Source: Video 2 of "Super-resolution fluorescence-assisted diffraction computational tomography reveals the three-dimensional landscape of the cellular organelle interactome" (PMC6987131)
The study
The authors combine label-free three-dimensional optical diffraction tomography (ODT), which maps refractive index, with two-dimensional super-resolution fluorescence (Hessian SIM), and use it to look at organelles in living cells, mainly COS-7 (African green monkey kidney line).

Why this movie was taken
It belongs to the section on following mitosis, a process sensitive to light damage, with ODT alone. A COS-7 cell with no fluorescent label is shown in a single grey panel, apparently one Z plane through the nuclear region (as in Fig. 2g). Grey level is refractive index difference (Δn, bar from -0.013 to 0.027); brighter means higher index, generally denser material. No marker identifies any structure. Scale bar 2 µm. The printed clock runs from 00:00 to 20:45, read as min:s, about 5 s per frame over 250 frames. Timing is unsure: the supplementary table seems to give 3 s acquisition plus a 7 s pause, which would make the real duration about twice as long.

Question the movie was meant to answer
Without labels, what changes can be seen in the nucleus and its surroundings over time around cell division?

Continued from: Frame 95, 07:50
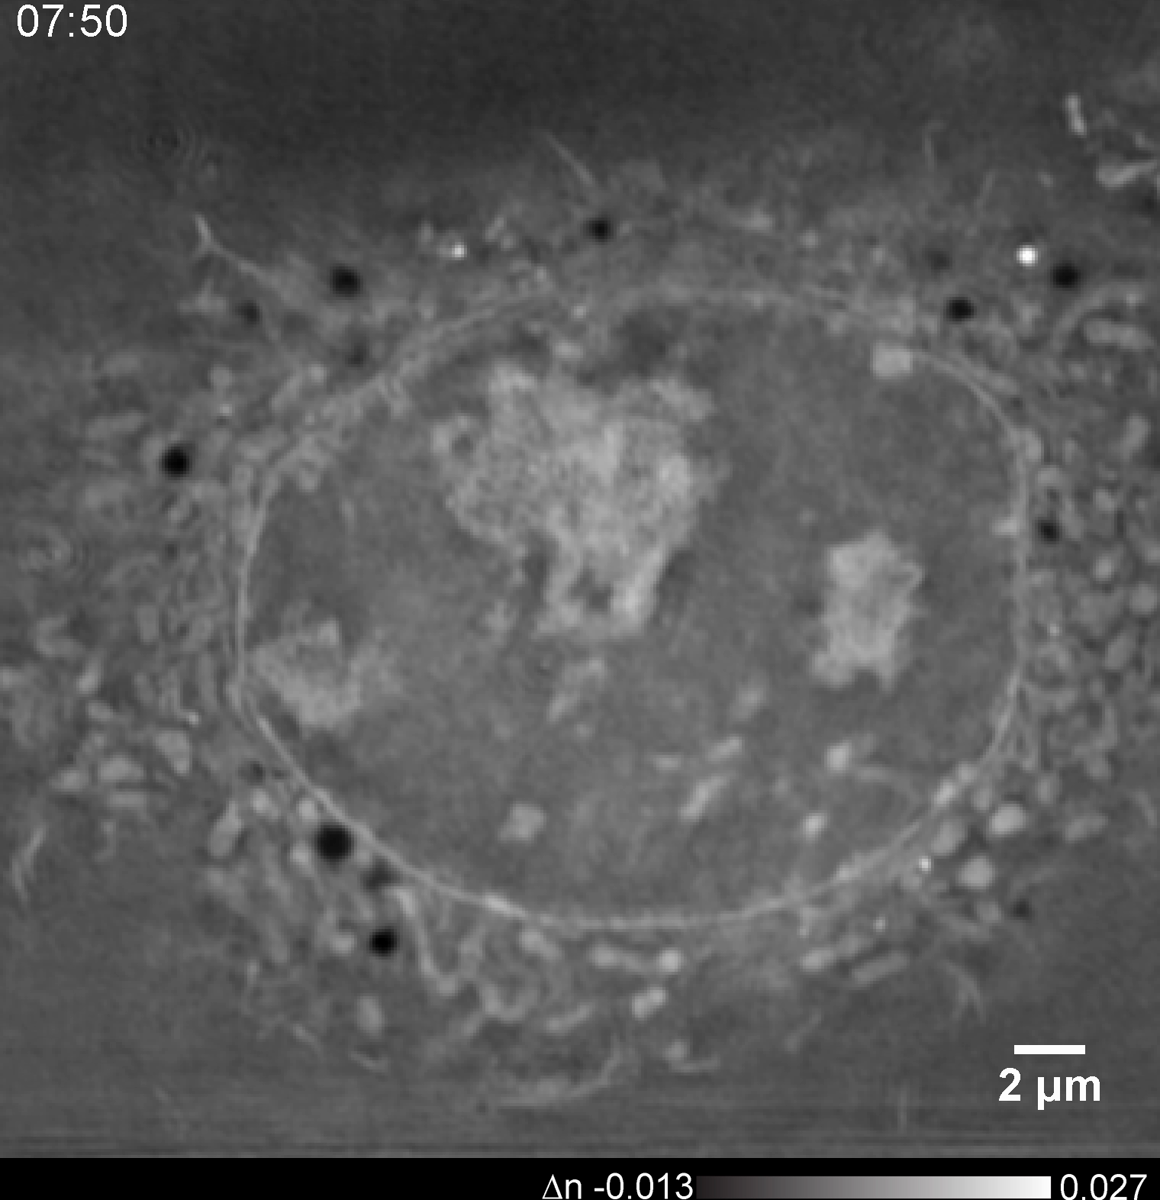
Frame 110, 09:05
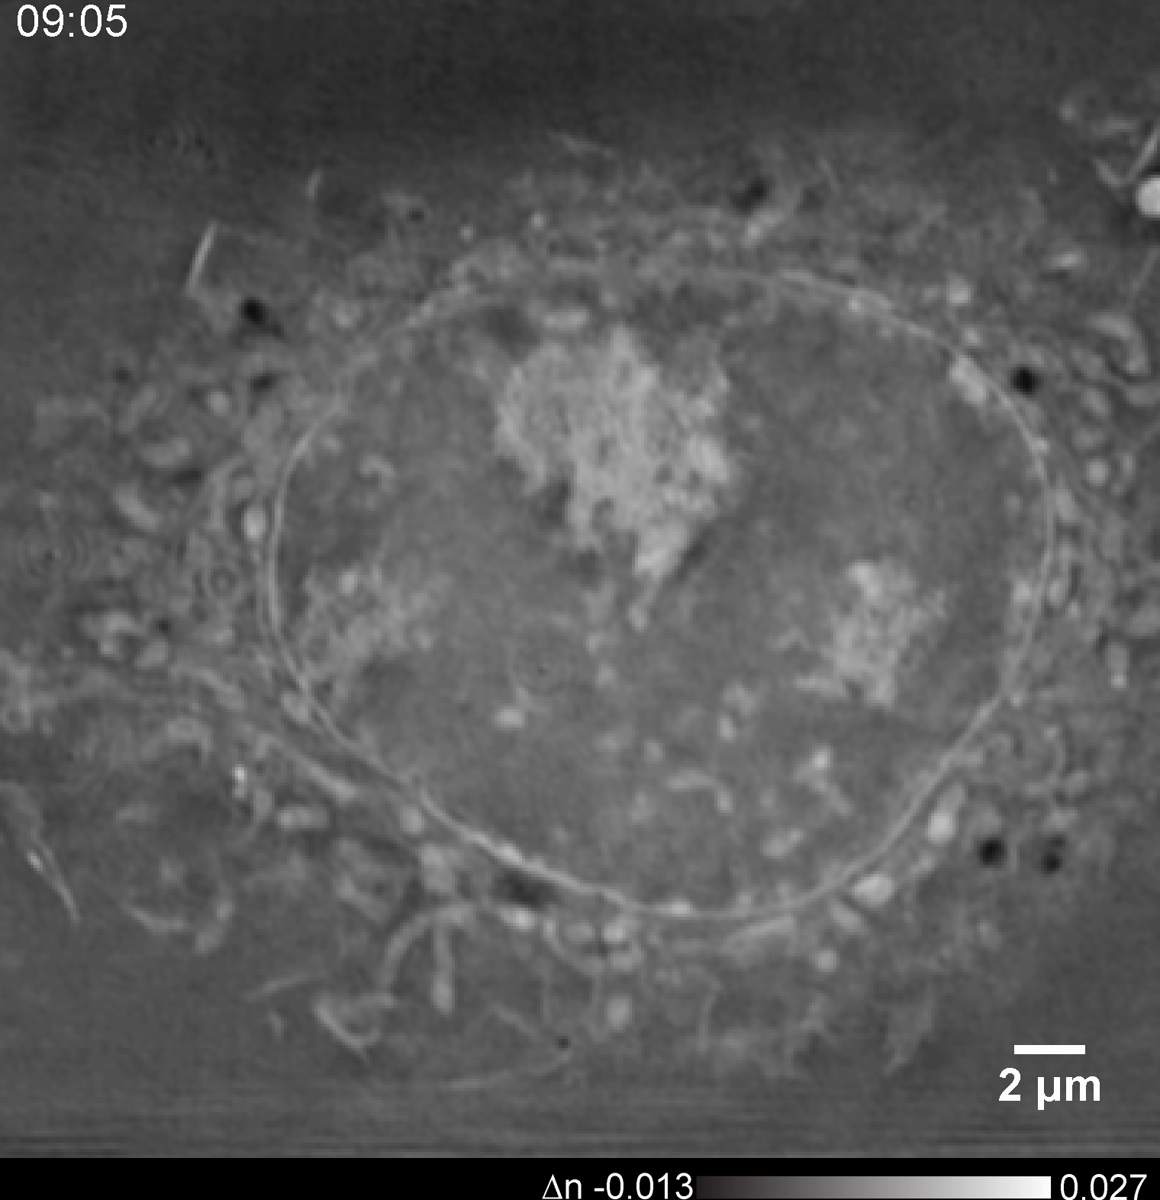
The cell turns its nucleus about 9° clockwise in 75 printed seconds and flattens its lower-left side. The left nucleolus rises, the right one sinks, and the small dense body at the upper right rim moves along, so the contents again turn nearly as one. The lower-left envelope retreats 1.5–2 µm, mostly between about 08:10 and 08:40, and then stays nearly straight. Rods or strands come to lie obliquely against this face, which fits cytoskeletal pressure there; whether they are mitochondria or filament bundles is unclear.

The left nucleolus changes from a compact body to diffuse grains, the right one becomes ragged, and the large one loses its left lobe and tapers. Short curved pieces are clearer in the lower nucleus. Early nucleolar dispersal and chromatin condensation could produce this, but the surrounding organelles also change, so a tilted or shifted slice remains equally plausible. The upper-left rim is still indistinct, yet the nucleus stays bounded, so mitotic entry is not shown.

Most low-index vesicles at the lower left disappear, one after lying farther out, through transport or loss from the plane.

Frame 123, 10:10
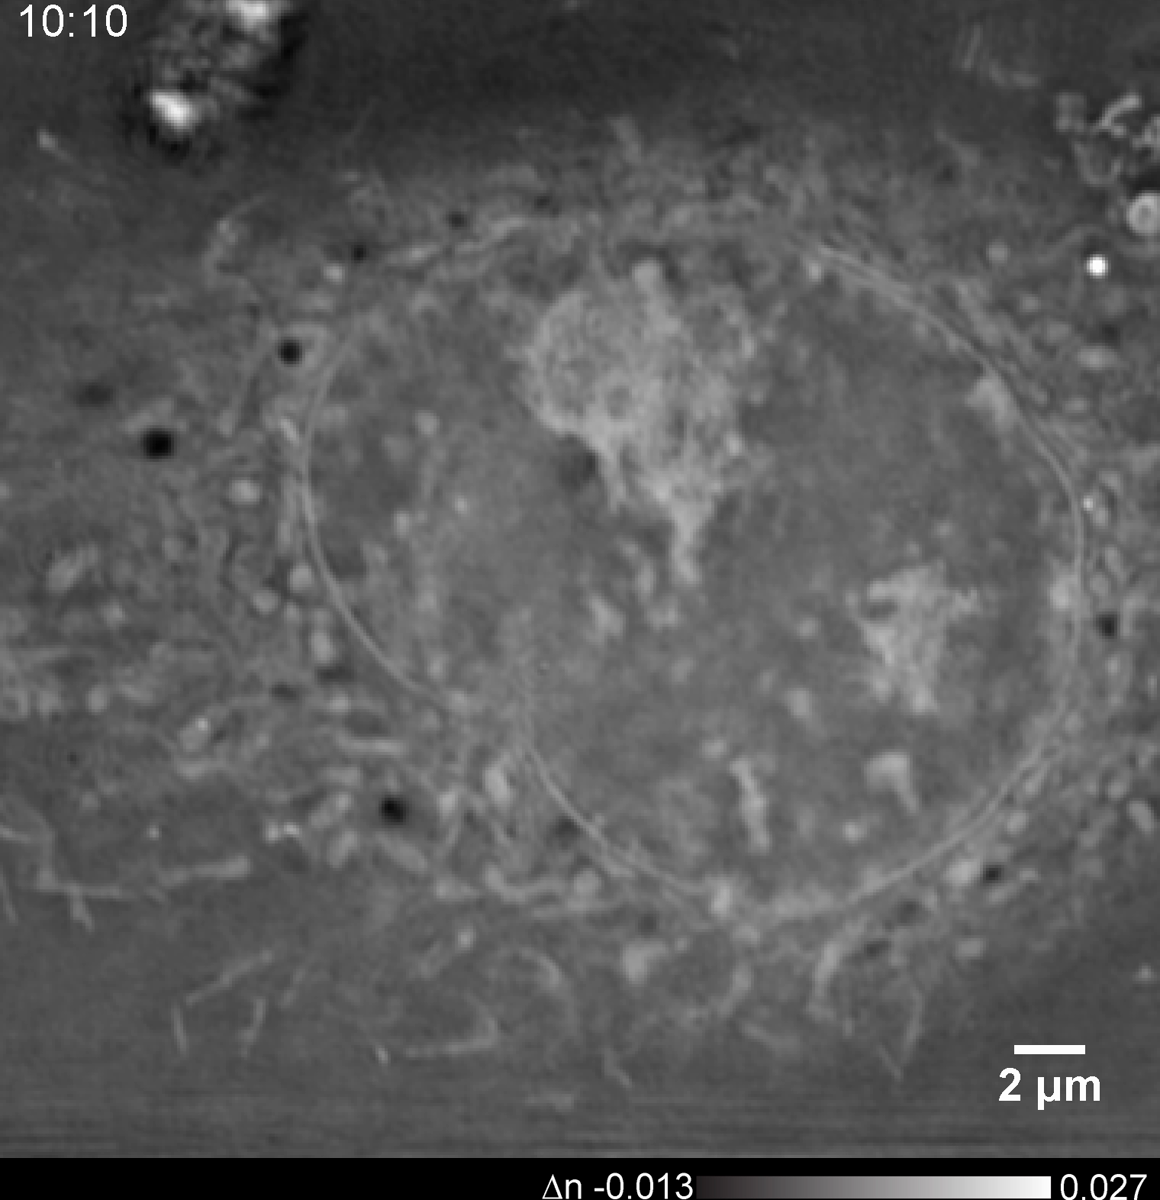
The cell now folds or opens its lower-left envelope, the face that had been flattened. Small kinks shift along this rim until about 09:40. By 10:00 it ends in two offset lips about 2 µm apart, the lower one curling into the nucleus, and the gap remains at 10:10. The inward curl suggests a cytoskeletal pull or push. Dynein-driven folding, as in late prophase in other cells, is possible, but the earlier upper-left notch relaxed. A fold leaving the plane remains likelier than rupture, as no organelles clearly enter the nucleus.

Meanwhile the nucleus slides about 1 µm rightward, mainly between 09:25 and 09:40, with little net rotation. The large nucleolus also rises by over 1 µm.

The left nucleolus fades to scattered grains, while two short dense bodies in the lower nucleus become distinct. Nucleolar dispersal and chromatin condensation would explain both, as would a changed slice. The large and right nucleoli persist, so mitotic entry is more plausible but unproven.

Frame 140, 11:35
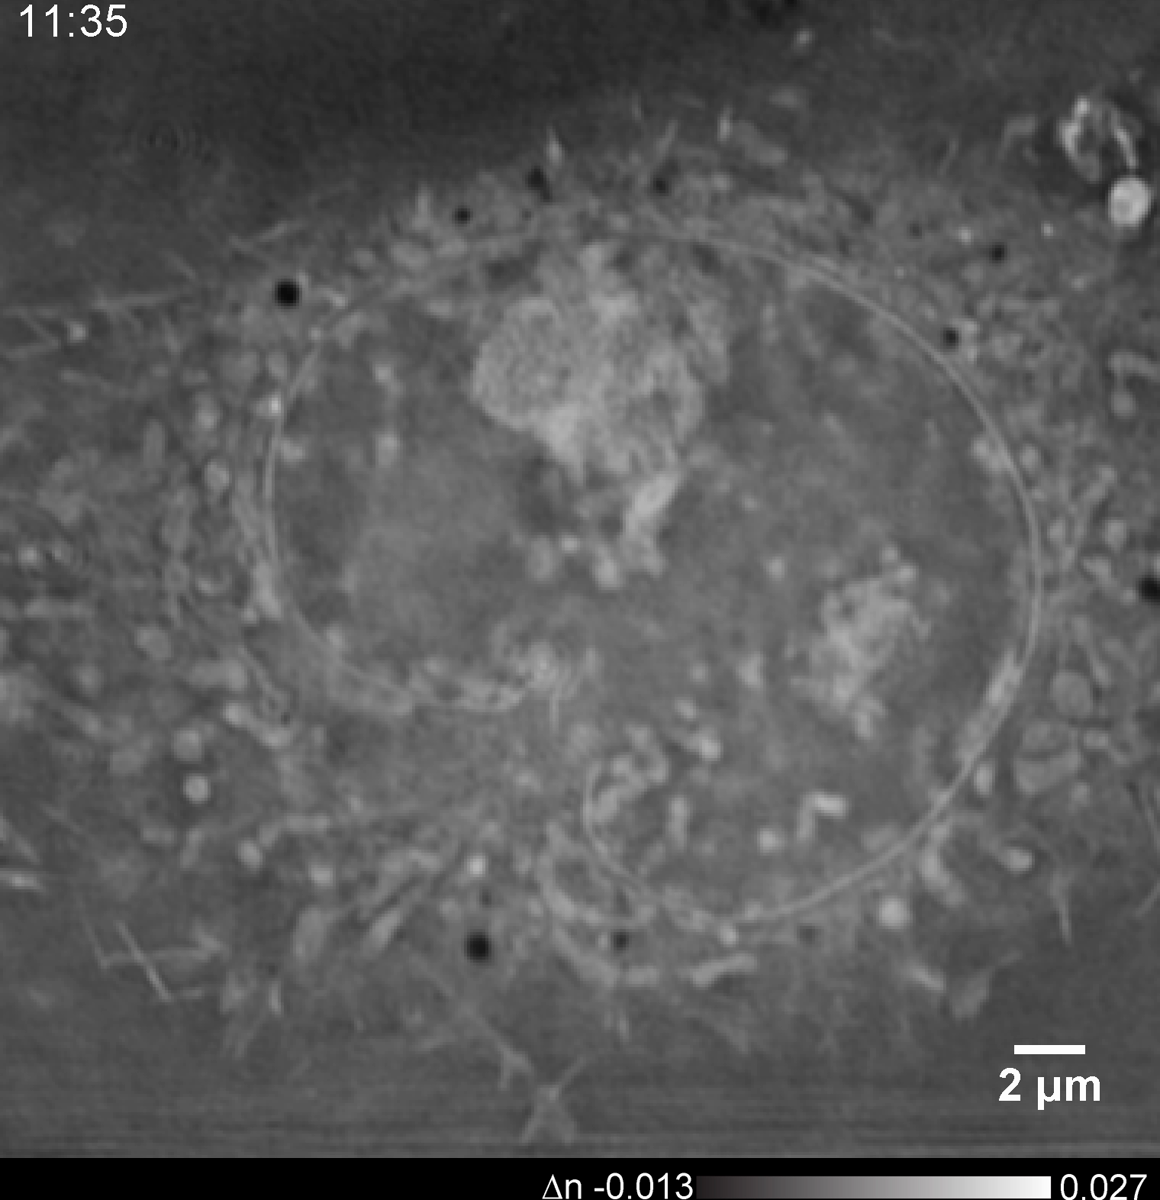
The cell drives the lower-left envelope inward, turning the gap into a wedge about 3 µm deep. From 10:40 the upper lip advances as a curved rim with dense clumps at its tip; by 11:05–11:20 the lower lip rises almost to meet it, faintly doubled, and at 11:35 it curls into the nucleus. Because both lips led to one apex, this supports deep infolding over a simple tear, though local rupture at the final gap remains possible. Rods point toward the wedge, probably aligned on microtubules; dynein pulling near a centrosome, as in late prophase elsewhere, would fit but is unlabelled.

Inside, two short bodies stay recognisable, one becoming hooked, and curved, beaded pieces appear by the lower lip. Their persistence makes condensing chromosomes more likely than slice changes alone. The right nucleolus loosens at its edges and the large one's tail breaks into grains. Prophase is now the favoured reading, unproven without a marker.

Meanwhile the nucleus slides about 1 µm left, with only a few degrees of clockwise turn.

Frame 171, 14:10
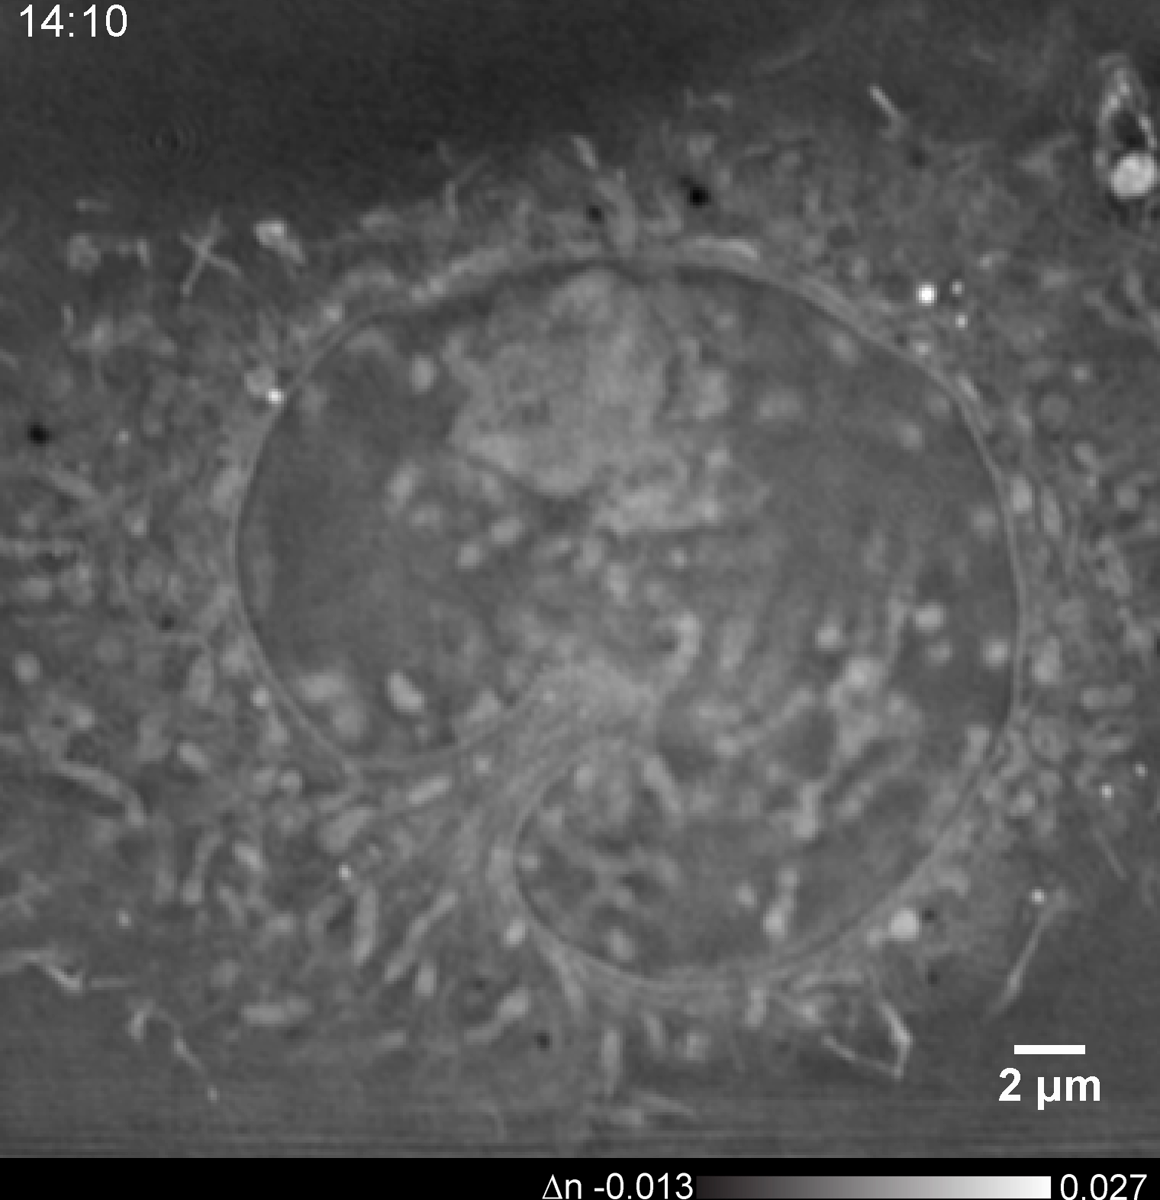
The cell is now very probably in prophase, with chromatin packing into separate bodies. A short rod appears in the nucleus's left-central area by 12:25, and pieces stay near it to 14:10. Rods and grains multiply elsewhere as the open nucleoplasm falls in index by roughly 0.001, fastest between about 12:25 and 13:00, as expected if dry mass gathers into chromosomes. The right nucleolus breaks into clumps and strands, perhaps mixed with chromosomes; the large one persists but looks smoother and paler, so nucleolar dispersal is incomplete.

The infolding deepens from about 3 to over 5 µm. By 13:45 fine fibres fill it and converge on its apex, with cytoplasmic rods, probably mitochondria, pointing along them. This strengthens the idea of microtubules focused at a centrosome, with dynein pulling the envelope in, though both are unlabelled. In other mammalian cells, dynein and kinesin-1 are both loaded onto the nuclear pores in G2 and together set the distance between centrosome and nucleus (PMC2850381). No sharp rim closes the apex, so local rupture is possible, but the envelope elsewhere still bounds the nucleus. Rotation has practically stopped, while the lower nucleus bulges nearly 2 µm downward.

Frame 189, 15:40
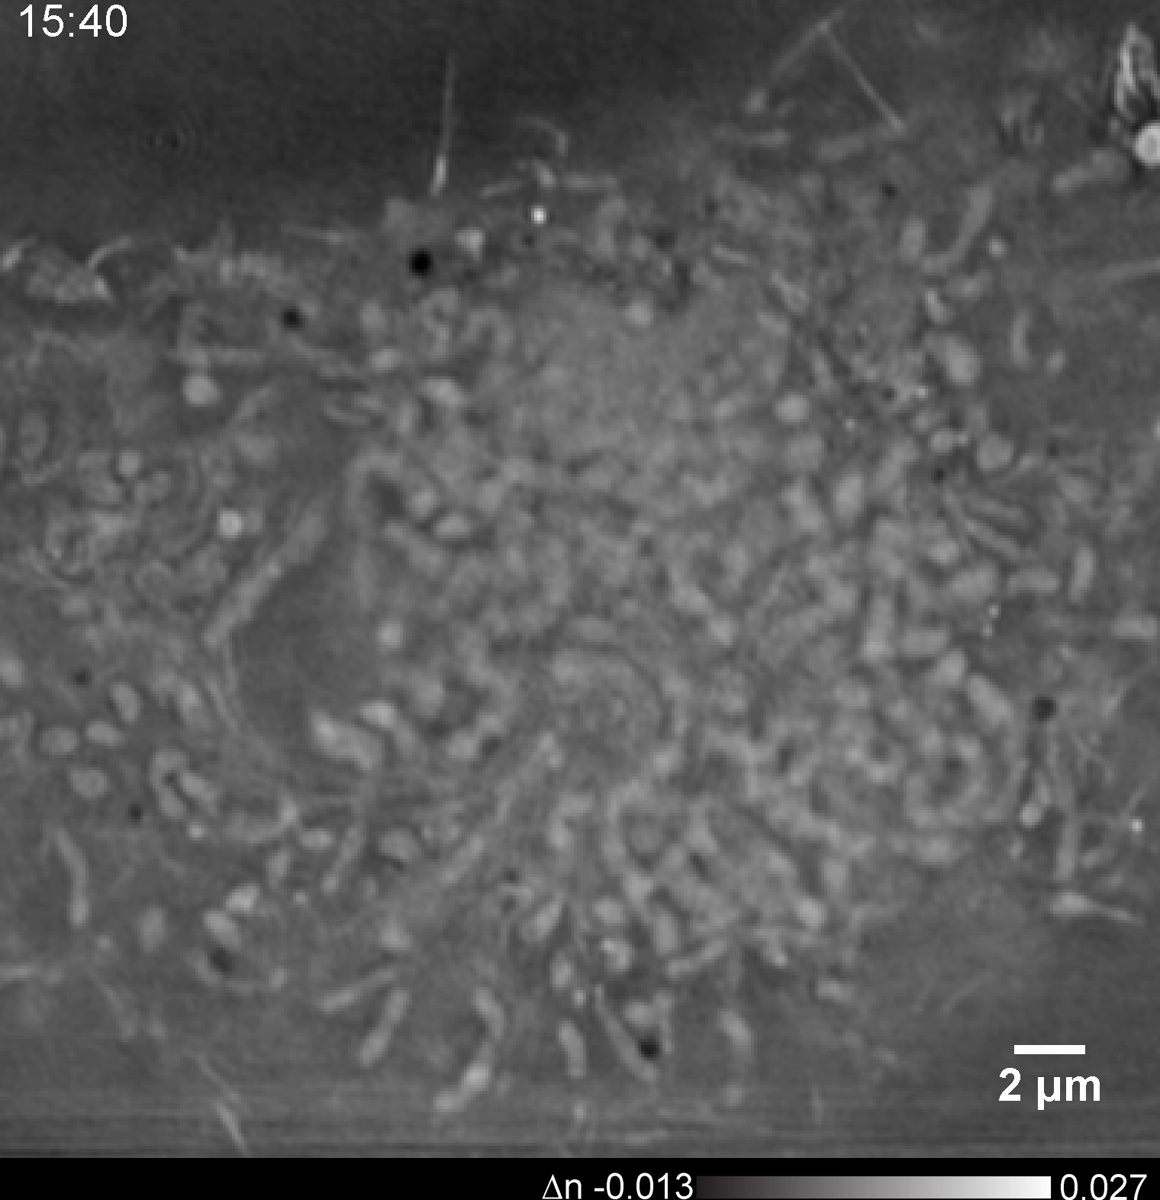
The cell breaks down its nuclear envelope and enters prometaphase, which confirms the prophase reading. The right envelope is still closed at 14:30, but by 14:35 several micrometres of its lower-right stretch, on the side away from the infolding, are gone. The upper remainder curls inward to a free end, and by 14:40 the lower rim lies slack, as a sheet would after losing tension. The lips of the infolding soften between 14:20 and 14:30 but are sharp again at 14:45, so in this plane the first opening is not there. The right side is gone by 14:55, while the left arc still holds a low-index pocket of nucleoplasm that shrinks but survives at 15:40.

Breakdown therefore looks like a tear that opens within one frame and spreads. In other mammalian cells, microtubules tear the envelope in a dynein-dependent way (PMC7028370), probably after phosphorylation weakens lamins and pores; pull at the infolding could stretch the far side until it gives way.

Once the barrier fails, nucleoplasm and cytoplasm mix and most of the low-index background fills in. Thick, worm-like bodies, probably chromosomes, crowd the former nucleus; mitochondria may now lie among them. The large nucleolus loses its edge and becomes a diffuse haze, so it is dispersing late.

Curved fibres surround the old infolding's apex, and bundles and rods radiate from there, supporting a centrosomal aster whose microtubules can now reach the chromosomes.

